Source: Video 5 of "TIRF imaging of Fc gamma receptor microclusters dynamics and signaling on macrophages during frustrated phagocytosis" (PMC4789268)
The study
The authors put mouse bone marrow-derived macrophages on a glass-supported lipid bilayer that carries mobile anti-biotin IgG bound to biotinylated lipid. The IgG engages Fcγ receptors, and the cell meets a flat surface that it cannot engulf (frustrated phagocytosis). They use TIRF microscopy, which excites only fluorophores within about 200 nm of the glass, to follow the receptor-bound IgG and downstream signalling proteins.

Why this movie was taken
It follows a lipid signal made by PI3K alongside the IgG. One macrophage expresses BtkPH-mCitrine (green), a probe that binds PI(3,4,5)P3. Magenta is Alexa Fluor 594-labelled IgG on the bilayer, used to show IgG-Fcγ receptor complexes. The cell also expresses an actin marker, shown in a separate movie. Single merged panel. Imaging began about 3 min after cells were added; one frame every 5 s, clock from 00:00:00 to 00:05:55 (h:min:s). Scale bar 10 µm.

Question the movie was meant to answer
Where at the cell's contact surface is PI(3,4,5)P3 found, how does this change over time, and how does it relate to the position of the IgG signal?

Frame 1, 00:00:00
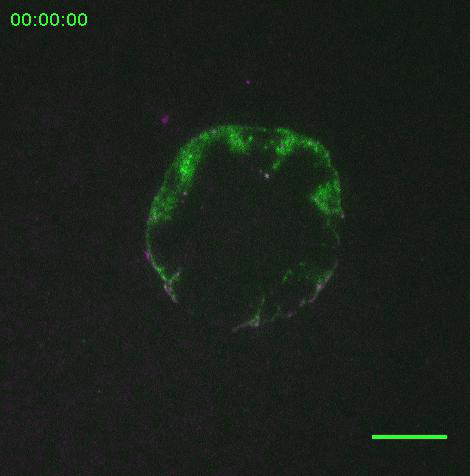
The macrophage has spread into a contact about 26 µm across, on IgG it can bind but not engulf. From other work, clustered Fcγ receptors are phosphorylated by Src-family kinases and recruit Syk, and class I PI3K then converts PI(4,5)P2 to PI(3,4,5)P3. This lipid brings PH-domain proteins to the membrane and supports actin-driven pseudopod extension and closure, while phosphatases such as SHIP-1 and PTEN remove it. Here the IgG is mobile, so receptor complexes can be carried along the contact, and the movie asks whether PI(3,4,5)P3 stays with them or occupies its own zone.

At this moment, about 3 min after plating, PI(3,4,5)P3 signalling is already on and confined to the periphery. BtkPH fills broad, patchy lobes several µm deep behind more than half of the margin, thins to a narrow rim elsewhere, and is interrupted along one stretch of the edge. IgG forms sparse puncta and short streaks, mostly at the rim, overlapping the probe best where the rim is thin; the broad BtkPH lobes contain little concentrated IgG. So lipid and receptor already coincide only partly. The centre lacks BtkPH, either because PI(3,4,5)P3 is low there or because the membrane has probably arched beyond the TIRF field.

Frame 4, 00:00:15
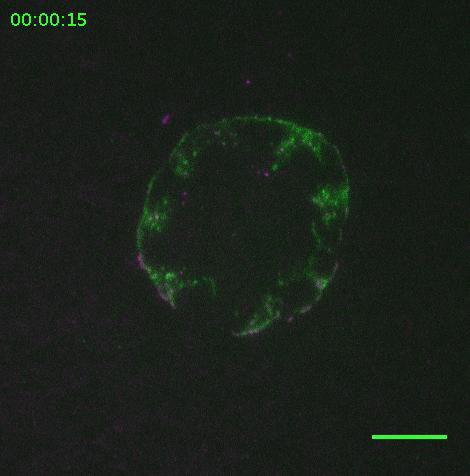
The macrophage is still spreading: its contact has widened from about 26 to 28 µm, and the upper margin has advanced by about 1 µm in 15 s. PI(3,4,5)P3 is being redistributed as the edge moves. The broad BtkPH lobes on the upper left fade and break into separate patches, leaving a thin BtkPH rim at the advancing edge and darker membrane between. Meanwhile, BtkPH patches strengthen and extend inward along the lower left and bottom. Local loss alongside local gain argues against simple bleaching and fits PI3K synthesis opposed by phosphatases. Membrane lifting out of the TIRF field behind the edge could also produce the dark gaps.

IgG changes less. Its streaks along the lower margin persist, with BtkPH mostly on their inner side, and a few inner IgG puncta stay nearly in place. One that overlapped BtkPH at the start now shows little, so a visible IgG cluster need not retain detectable PI(3,4,5)P3. The interruption in the lower margin has not closed.

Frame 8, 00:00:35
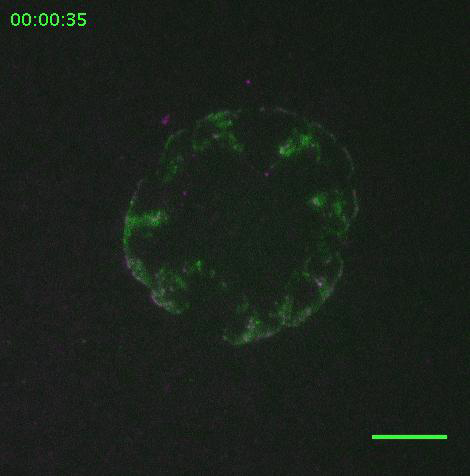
The macrophage keeps extending pseudopods over the IgG, and its PI(3,4,5)P3 is separating into a moving rim and patches left behind. The contact widens from about 28 to 31 µm in 20 s. It advances as separate lobes with notches between them, and the gap in the lower margin narrows.

On the upper right, a BtkPH patch that had been continuous with the edge stays nearly in place while the rim moves out, leaving a dark band a few µm wide. On the left, a similarly stationary patch instead becomes a radial bar of BtkPH reaching the new edge, and a fresh patch appears at the upper-left margin. The membrane is therefore not simply carrying one ring of lipid outward; local PI3K activity probably rises and falls, although uneven contact with the glass could contribute.

Weak IgG signal now accompanies BtkPH along the upper and right rim, so new receptor engagement probably occurs there. The two persistent inner IgG puncta remain without clear BtkPH, whereas IgG within the left patch keeps it, so the coupling varies by site.

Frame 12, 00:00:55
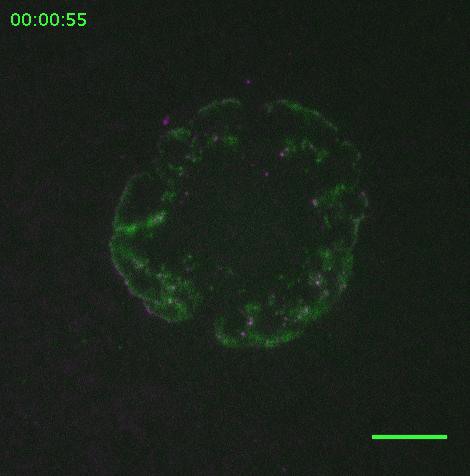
The macrophage continues to spread, and the split between an advancing PI(3,4,5)P3 rim and older sites behind it becomes clearer. The contact widens from about 31 to 34 µm, mainly at the sides and top, while the gap in the lower margin narrows further. Along the top, the BtkPH rim now lies about 5 µm outside a row of nearly stationary inner spots, and its upper-right arc has brightened.

The inner patches at the upper right and right lose much of their BtkPH over several frames, exposing IgG puncta at their inner ends that hardly move. IgG near the bottom margin likewise becomes more distinct as its BtkPH weakens. Receptor clusters thus seem to outlast strong PI(3,4,5)P3, probably because phosphatases overtake local PI3K; membrane lifting is less likely where IgG stays visible, though bilayer-bound IgG could remain without the cell.

This loss is not uniform: the left radial bar still joins a stationary, IgG-containing inner end to the moving edge, lengthening as that edge advances.

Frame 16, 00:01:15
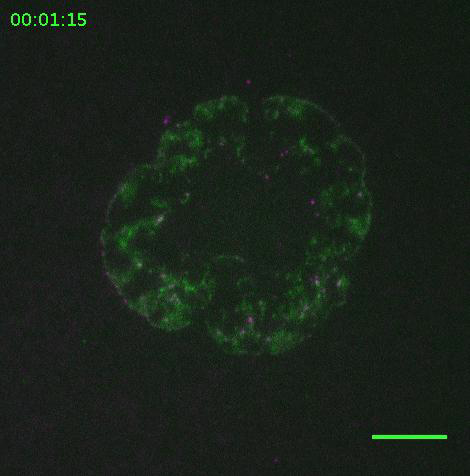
The macrophage is still spreading, perhaps more slowly (about 34 to 36 µm in 20 s), and PI(3,4,5)P3 signalling is switching back on behind parts of its edge. In the top and upper-left lobes, BtkPH broadens from thin rims and arcs into patches a few µm deep, with little concentrated IgG. PI3K products therefore either form away from dense receptor clusters or spread from them; membrane settling back into the TIRF field could contribute.

On the left, the radial bar loses its link to the edge. Its outer end merges with a neighbouring band into a curve 2–3 µm behind the advancing margin, while its IgG-containing inner end barely moves. At the right, an IgG punctum has now lost nearly all BtkPH, whereas lower-left rim IgG lies just outside the probe.

A faint BtkPH arc also appears in the previously dark lower centre, through brief local synthesis or renewed membrane contact.

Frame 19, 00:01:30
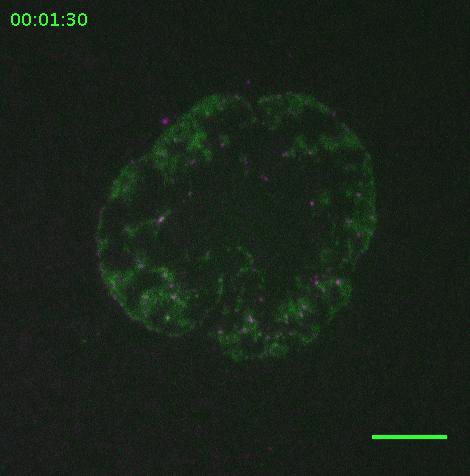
The macrophage spreads on at much the same pace (about 36 to 37–38 µm across in 15 s), and it is now filling the notches between its pseudopods. The upper-left indentation nearly disappears and the top cleft narrows, while the clefts at the bottom and lower right persist. PI(3,4,5)P3 keeps turning over at different sites. BtkPH widens into a more continuous band along the upper-left and right margins, but the broad patches at the lower-left edge and the bottom fade and break up.

On the left, the curved BtkPH band steadily weakens, while the IgG cluster at its inner end stays in place and keeps some probe. Receptor complexes may therefore sustain local PI3K activity there, although inner IgG at the right still has little probe.

In the lower centre, the arc outlasts the brief event I suggested: it extends, then breaks into spots. A separate thin ring, about 2.5 µm wide, appears beneath it, enlarges and becomes discontinuous. In other macrophages on IgG-coated glass, expanding circular actin waves are accompanied by phosphoinositide zones (PMC12111861), so an expanding signalling front is plausible; the border of a changing membrane contact could look the same to this probe.

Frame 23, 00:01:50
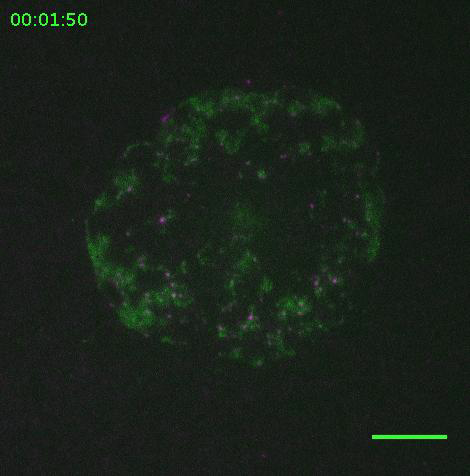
The macrophage is still widening its contact, from about 37–38 to 39–40 µm, and its PI(3,4,5)P3 is breaking from a nearly continuous rim into separate sites. The top pseudopods have merged, with BtkPH bridging their former cleft and new patches behind it. Along the lower right, BtkPH fades to scattered spots, so the edge there is hard to trace.

The left side shows a full cycle of gain and loss: the upper-left patch strengthens over about 10 s, then shrinks as the margin moves on, leaving bright IgG puncta at its inner border. PI3K output is probably brief across each patch, then overtaken by phosphatases. The neighbouring curved band has vanished, but its IgG cluster keeps BtkPH on and beside it, weaker than before yet well above the surrounding membrane, which supports some sustained PI3K activity there.

Receptor complexes also move against the spreading edge: IgG puncta on most sides now creep toward the centre at roughly 0.8 µm/min, while an IgG spot on the bilayer outside the cell stays fixed. This fits coupling to retrograde actin flow.

In the lower centre, arcs and rings give way to compact BtkPH patches with little IgG. A diffuse haze also appears at the centre, probably as the cell body settles and brings cytosolic probe into the TIRF field, rather than from new lipid.

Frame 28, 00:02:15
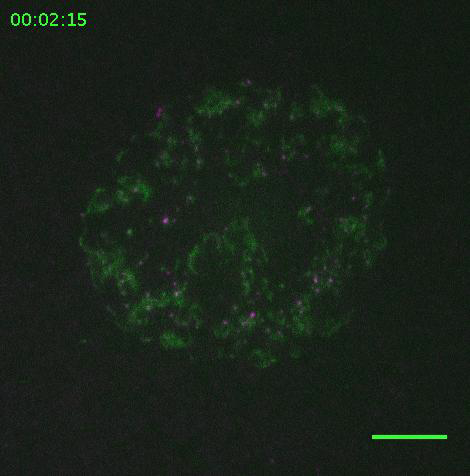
The macrophage has nearly stopped spreading (about 40 to 41 µm across), but PI(3,4,5)P3 is still being reorganised inside the contact. In the lower centre, the compact BtkPH patches give way to arcs, which link over 15–20 s into an arch about 8 µm wide. Its crest shifts 1–2 µm toward the cell centre around a probe-poor interior with little IgG, while the central haze fades. A travelling zone of PI3K output could produce this, as could the border of membrane lifting off or settling.

At the periphery, the top and right bands break into patches, with one lying farther inward on the right, and the lower-left patch narrows. The upper-left patch instead extends inward around its IgG puncta, so PI3K output there is not simply a brief pulse, as I suggested.

IgG puncta keep creeping centripetally. The inner left cluster moves about 0.5 µm inward in 25 s, overlapping BtkPH more at 00:02:05–00:02:10, then less, and the puncta of the upper-left patch move about 0.8 µm. By contrast, an IgG cluster at the upper-left edge moves steadily outward by about 1 µm, probably carried or pushed by the margin.

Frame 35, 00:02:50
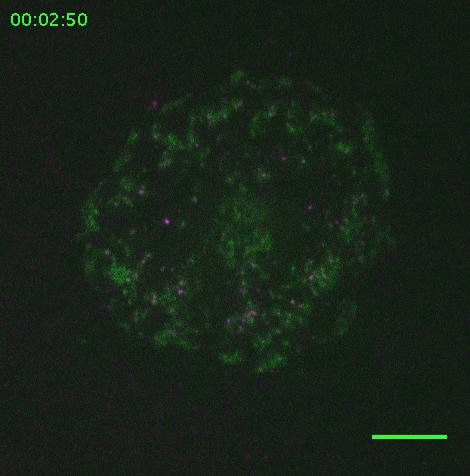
The macrophage spreads only slightly further (about 41 to 42 µm across), while PI(3,4,5)P3 continues to turn over beneath it. In the lower centre, the BtkPH arch collapses: its left limb shifts inward and breaks up as its crest runs into a central haze about 7–9 µm across. The haze is strongest around 00:02:30–00:02:40, then becomes patchier. Its diffuse onset without concentrated IgG favours the cell body settling and bringing cytosolic probe into the TIRF field; the patches within it could be membrane PI(3,4,5)P3, so a converging lipid front remains possible.

The upper-left inner patch loses most of its BtkPH, but what is left is concentrated on its IgG puncta, so lipid persists longest where receptors are clustered. IgG right of centre loses most of its overlapping probe, so this is not universal. BtkPH meanwhile builds a long band along the upper-right edge and a compact patch at the lower left, probably where PI3K output temporarily exceeds phosphatase activity.

The IgG cluster at the upper-left edge moves outward by another 1.5 µm, whereas puncta inside the contact go on creeping inward: the upper-left ones by about 0.8 µm, the inner left cluster by about 0.3 µm.

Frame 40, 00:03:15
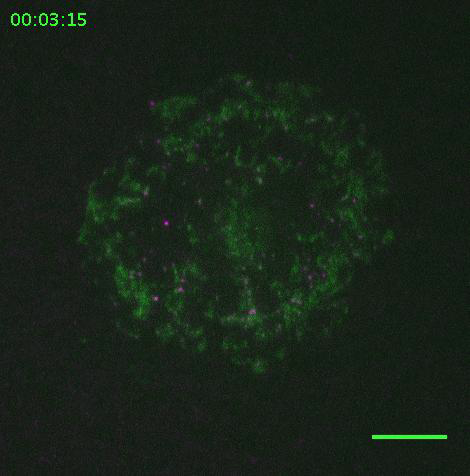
The macrophage has now essentially stopped spreading (still about 42 µm across), yet PI(3,4,5)P3 keeps turning over, so continued PI3K signalling does not require net expansion of the contact. One part of the edge already gives way: along the lower right, the outer BtkPH strip fades and the marked contact draws in by about 2 µm, through retraction or lifting. On the upper right, the long BtkPH band at the edge fades while a broader, patchy belt builds several µm farther in. This is probably new synthesis behind a quieter margin, although uneven membrane contact could contribute.

The upper-left rim thickens over 15–20 s into a patch about 3 µm deep beside the edge IgG cluster, whose outward drift has nearly stopped. The neighbouring margin loses its BtkPH, leaving a gap that could be lipid loss or local lifting. The lower-left patch lengthens along the contact toward an IgG punctum, but the bright inner left IgG cluster pauses in its inward creep and has little or no clear probe.

The central haze persists without sharpening into a front, then weakens slightly, which further favours cytosolic probe under the settled cell body over converging lipid.

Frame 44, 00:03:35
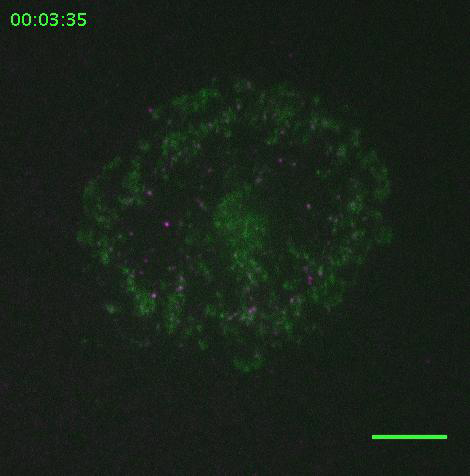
The macrophage keeps its width (still about 42 µm across), although the lower-right margin stays drawn in, and PI(3,4,5)P3 keeps moving between sites, so PI3K and phosphatase activity remain locally unbalanced. On the right, the inner BtkPH belt thins and breaks up as a band returns at the margin outside it. At the lower right, BtkPH fades around an IgG pair that stays in place, again leaving receptor clusters without strong lipid.

At the lower left, the long patch contracts to a compact one against an IgG punctum, and a second patch gathers just outside neighbouring IgG, strongest around 00:03:30; receptor-linked PI3K may be feeding both. The upper-left rim patch shifts along the edge, away from its IgG cluster. That cluster now moves back inward by about 1 µm, probably with slight local retraction. Several puncta on the left and lower left creep about 0.2–0.4 µm toward the centre; the bright inner left cluster shifts about 0.25 µm, still with only weak BtkPH.

The central haze recovers and widens to about 7 µm. It remains diffuse, consistent with the cell body pressing closer, while a patchy extension toward the bottom, with faint IgG, could include membrane lipid.

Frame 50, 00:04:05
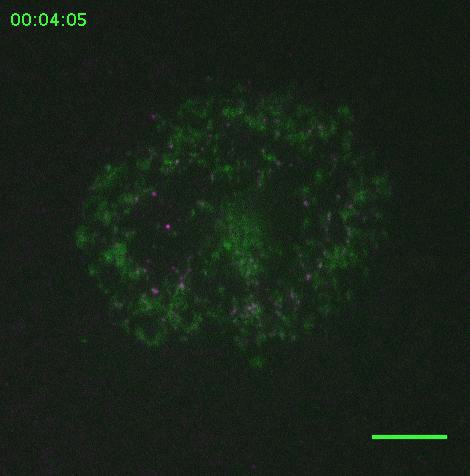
The macrophage still spans about 42 µm, but its contact area slips by a few percent as the top and bottom margins begin to withdraw. PI(3,4,5)P3 continues to be made and lost at separate sites. Along the top, BtkPH builds a broad belt up to about 00:04:00, then breaks into patches and thins at the outer edge, as small BtkPH spots appear several µm farther in. The upper-left edge IgG cluster moves inward again by just under 1 µm, mostly in the last 5 s, which fits slight local retraction.

Receptor complexes inside the contact creep centripetally on all sides at roughly 0.9 µm/min, so inward transport does not wait for strong retraction. The inner left cluster moves least and carries only weak BtkPH.

On the left, a BtkPH patch with little IgG strengthens steadily from about 00:03:50. The compact lower-left patch spreads toward the edge and opens into a loop with a probe-poor middle, leaving its IgG punctum at the inner side; lipid may be spreading outward while phosphatases clear the interior, or the membrane may be lifting there. Beside it, IgG briefly forms a short radial streak, perhaps aligned by actin or a membrane fold.

The central haze is most compact around 00:03:45–00:03:50, then weakens and becomes patchier, probably as the cell body shifts against the contact.

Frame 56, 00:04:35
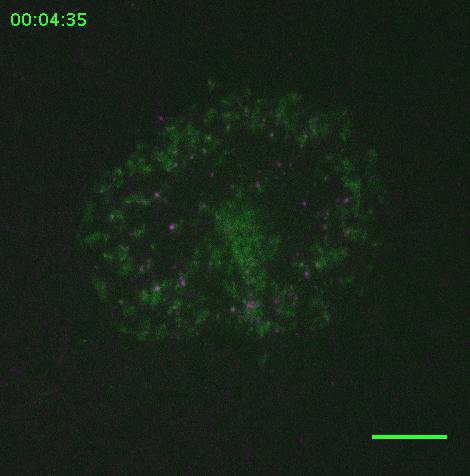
The macrophage seems to be moving from holding its spread area to slight contraction: its contact narrows from about 42 to 40–41 µm. The upper-left edge IgG cluster moves inward by another 1 µm or so. The inner left IgG clusters, which had been creeping inward since the contact was still spreading, move another 0.3–0.5 µm toward the centre, while IgG on the right shifts slightly the opposite way. This convergence is hard to explain by stage drift and fits receptor complexes coupled to centripetal actin flow; whether myosin assists cannot be seen here.

PI(3,4,5)P3 breaks into smaller sites. The lower-left BtkPH loop disappears early, the strong left patch fragments, and inner spots near the top fade, leaving isolated IgG puncta. One short radial BtkPH streak still points toward an inner left IgG cluster.

The central haze lengthens into a wedge with a sharper left border, reaching toward lower-central IgG that condenses from a diffuse patch into a compact spot. Closer contact of the cell body still seems likeliest, but this border makes a membrane PI(3,4,5)P3 contribution harder to exclude.

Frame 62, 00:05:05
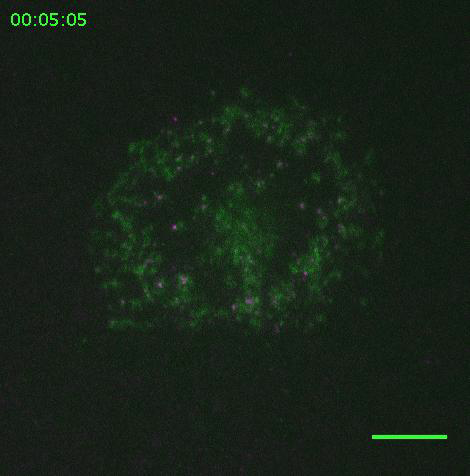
The macrophage is now clearly contracting: its contact narrows from about 40–41 to 39 µm, mostly as the left margin retracts, and a small process at the bottom disappears early. The upper-left edge IgG cluster moves inward by nearly 2 µm, while inner clusters on the left, right and bottom creep about 0.3–0.5 µm toward the centre. This convergence from several sides strengthens the case for receptor complexes coupled to centripetal actin flow, faster near the edge.

PI(3,4,5)P3 signalling persists during this retraction. From about 00:04:50, BtkPH builds into patches beside IgG at the lower right and bottom, probably through renewed local PI3K activity. The bright inner left cluster, which had carried little probe during the plateau, gains some BtkPH: a short streak reaches it around 00:04:40 and a small spot lies beside it at 00:05:05. The BtkPH streak pointing to another left cluster fades, leaving IgG puncta.

The central haze rounds out by 00:04:45–00:04:50, losing its sharp left border, then dims and becomes patchy. This again favours a shifting cell body over a lipid front.

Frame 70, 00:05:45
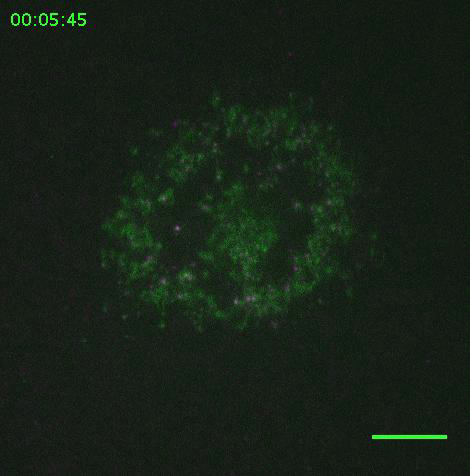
The macrophage's contraction has become more general: IgG clusters on the left, right and lower sides all creep about 0.5–1 µm toward the centre, and one at the lower right moves about 1.5 µm. Such convergence again fits receptor complexes coupled to centripetal actin flow. Myosin II may add to the inward pull, but in other work its inhibition has only a limited effect on tangential traction during frustrated phagocytosis (PMC8585483). The main BtkPH-marked contact narrows from about 39 to 34–36 µm, leaving sparse spots outside the right margin, and the lower-left edge loses its outer BtkPH strip by about 00:05:20.

PI(3,4,5)P3 does not shut off. Scattered BtkPH sites gather into a more continuous, patchy belt, most clearly at the right and bottom, where it now lies alongside several IgG puncta. Renewed PI3K activity could build it, but retraction would also crowd existing lipid and folded membrane. Most IgG puncta carry more BtkPH than the membrane around them: one left cluster gains a clear patch, while the bright inner left cluster keeps a weak signal but loses the small spot beside it.

The central haze rounds up and weakens its extension toward the bottom IgG, consistent with a shifting cell body.

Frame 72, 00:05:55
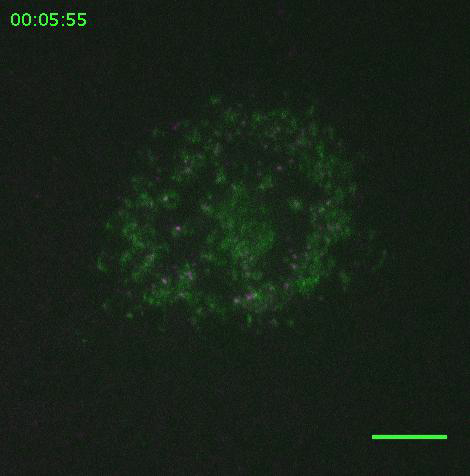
The macrophage is still contracting slightly as the record ends. The outer BtkPH along the bottom recedes to isolated spots, and small BtkPH arcs remain outside the main belt on both sides, probably bits of trailing margin. IgG clusters at the bottom, lower left and upper-left edge move inward by only about 0.2–0.4 µm. Two close bottom puncta draw together, but they have separated and rejoined before, so lasting fusion is not shown.

PI(3,4,5)P3 stays patchy: BtkPH breaks up along the top and left but brightens at the lower right, beside rather than on the nearby IgG. The inner left cluster stays in place and keeps a weak BtkPH signal, with faint patches next to it. The central haze persists without a sharp front.

Overall, PI(3,4,5)P3 formed mainly at the periphery, in short-lived patches that outlasted spreading. BtkPH was usually higher on IgG puncta than just around them, yet most of the BtkPH-rich membrane held no concentrated IgG. Receptor clustering therefore favours local lipid but does not account for its overall pattern; the local PI3K–phosphatase balance probably does.

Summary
The macrophage engages mobile IgG that it cannot engulf. In other work, Fcγ receptors signal through Src-family kinases and Syk to PI3K, whose PI(3,4,5)P3 supports pseudopod extension until phosphatases remove it.

At 00:00:00 the contact was about 26 µm across, and BtkPH already marked broad lobes and a thin peripheral rim. The cell spread as separate pseudopods to about 36 µm by 00:01:15, then filled the notches between them and reached about 42 µm near 00:02:50. The lipid zone broke from rim and lobes into patches that gained and lost probe within seconds to tens of seconds, while many IgG puncta persisted. From about 00:01:00 onward, most of these puncta crept toward the centre at roughly 0.5–1 µm/min, even while the edge was still advancing; an IgG spot outside the cell stayed fixed. Retrograde actin flow probably carried them.

Turnover continued as the cell held its width until about 00:04:05, although the lower-right margin drew in from about 00:03:00. The contact then contracted, and the main BtkPH-marked zone was about 34–36 µm across by 00:05:45, a patchy belt. The diffuse central BtkPH signal was probably cytosolic probe under the settling cell body.

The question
PI(3,4,5)P3 lay mainly at the periphery: in broad lobes and a thin rim during early spreading (00:00:00), in patches behind the edge (00:01:15), then in scattered sites (00:02:50, 00:04:05) and a belt drawn inward during contraction (00:05:55). The relationship to IgG was lopsided. About three-quarters of the time, tracked IgG puncta carried more BtkPH than the membrane around them, against about one-fifth for matched positions elsewhere, and this was least common around 00:03:40–00:04:05. A few puncta had little probe for long periods, such as two inner ones early on and the bright inner left cluster during the plateau. Conversely, only about 5–15% of the BtkPH-bright area lay within 0.7 µm of concentrated IgG. Receptor clusters thus favour local lipid, but most lipid forms or spreads away from them.

The movie answers location and timing fairly clearly, and the relationship partly. Some IgG may not be receptor-bound, membrane height affects the probe signal, video compression blurs fine colour overlap, and this is one cell.

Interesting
1. BtkPH formed arcs and a ring in the lower centre (00:01:15–00:02:50), with little IgG, and the same cell's actin recording shows the same shapes. Other macrophages on IgG-coated glass make circular actin waves with phosphoinositide zones (PMC12111861), so these could be PI3K–actin fronts, or borders of lifting membrane. Confidence is low to moderate. The two recordings look so alike that bleed-through should be excluded; a co-expressed inert membrane marker and PI3K inhibition would separate the explanations.

2. An IgG aggregate outside the cell at 00:00:00 moved outward by about 2–3 µm as the upper-left edge reached it, while puncta inside the contact were moving inward; it then moved inward by about 4 µm by 00:05:55. The edge may push it before receptors couple it to retrograde flow. The movement is clear; the mechanism is uncertain. Tests are Fcγ receptor blockade, and actin imaging with Arp2/3 or myosin II inhibition.

3. Patchy PI(3,4,5)P3 persisted and gathered during contraction, so the lipid does not simply report protrusion. It might support later closure, or retraction may merely crowd membrane. Confidence is high for persistence, low for function. Normalising to a membrane marker and acutely inhibiting PI3K at the plateau would test this.

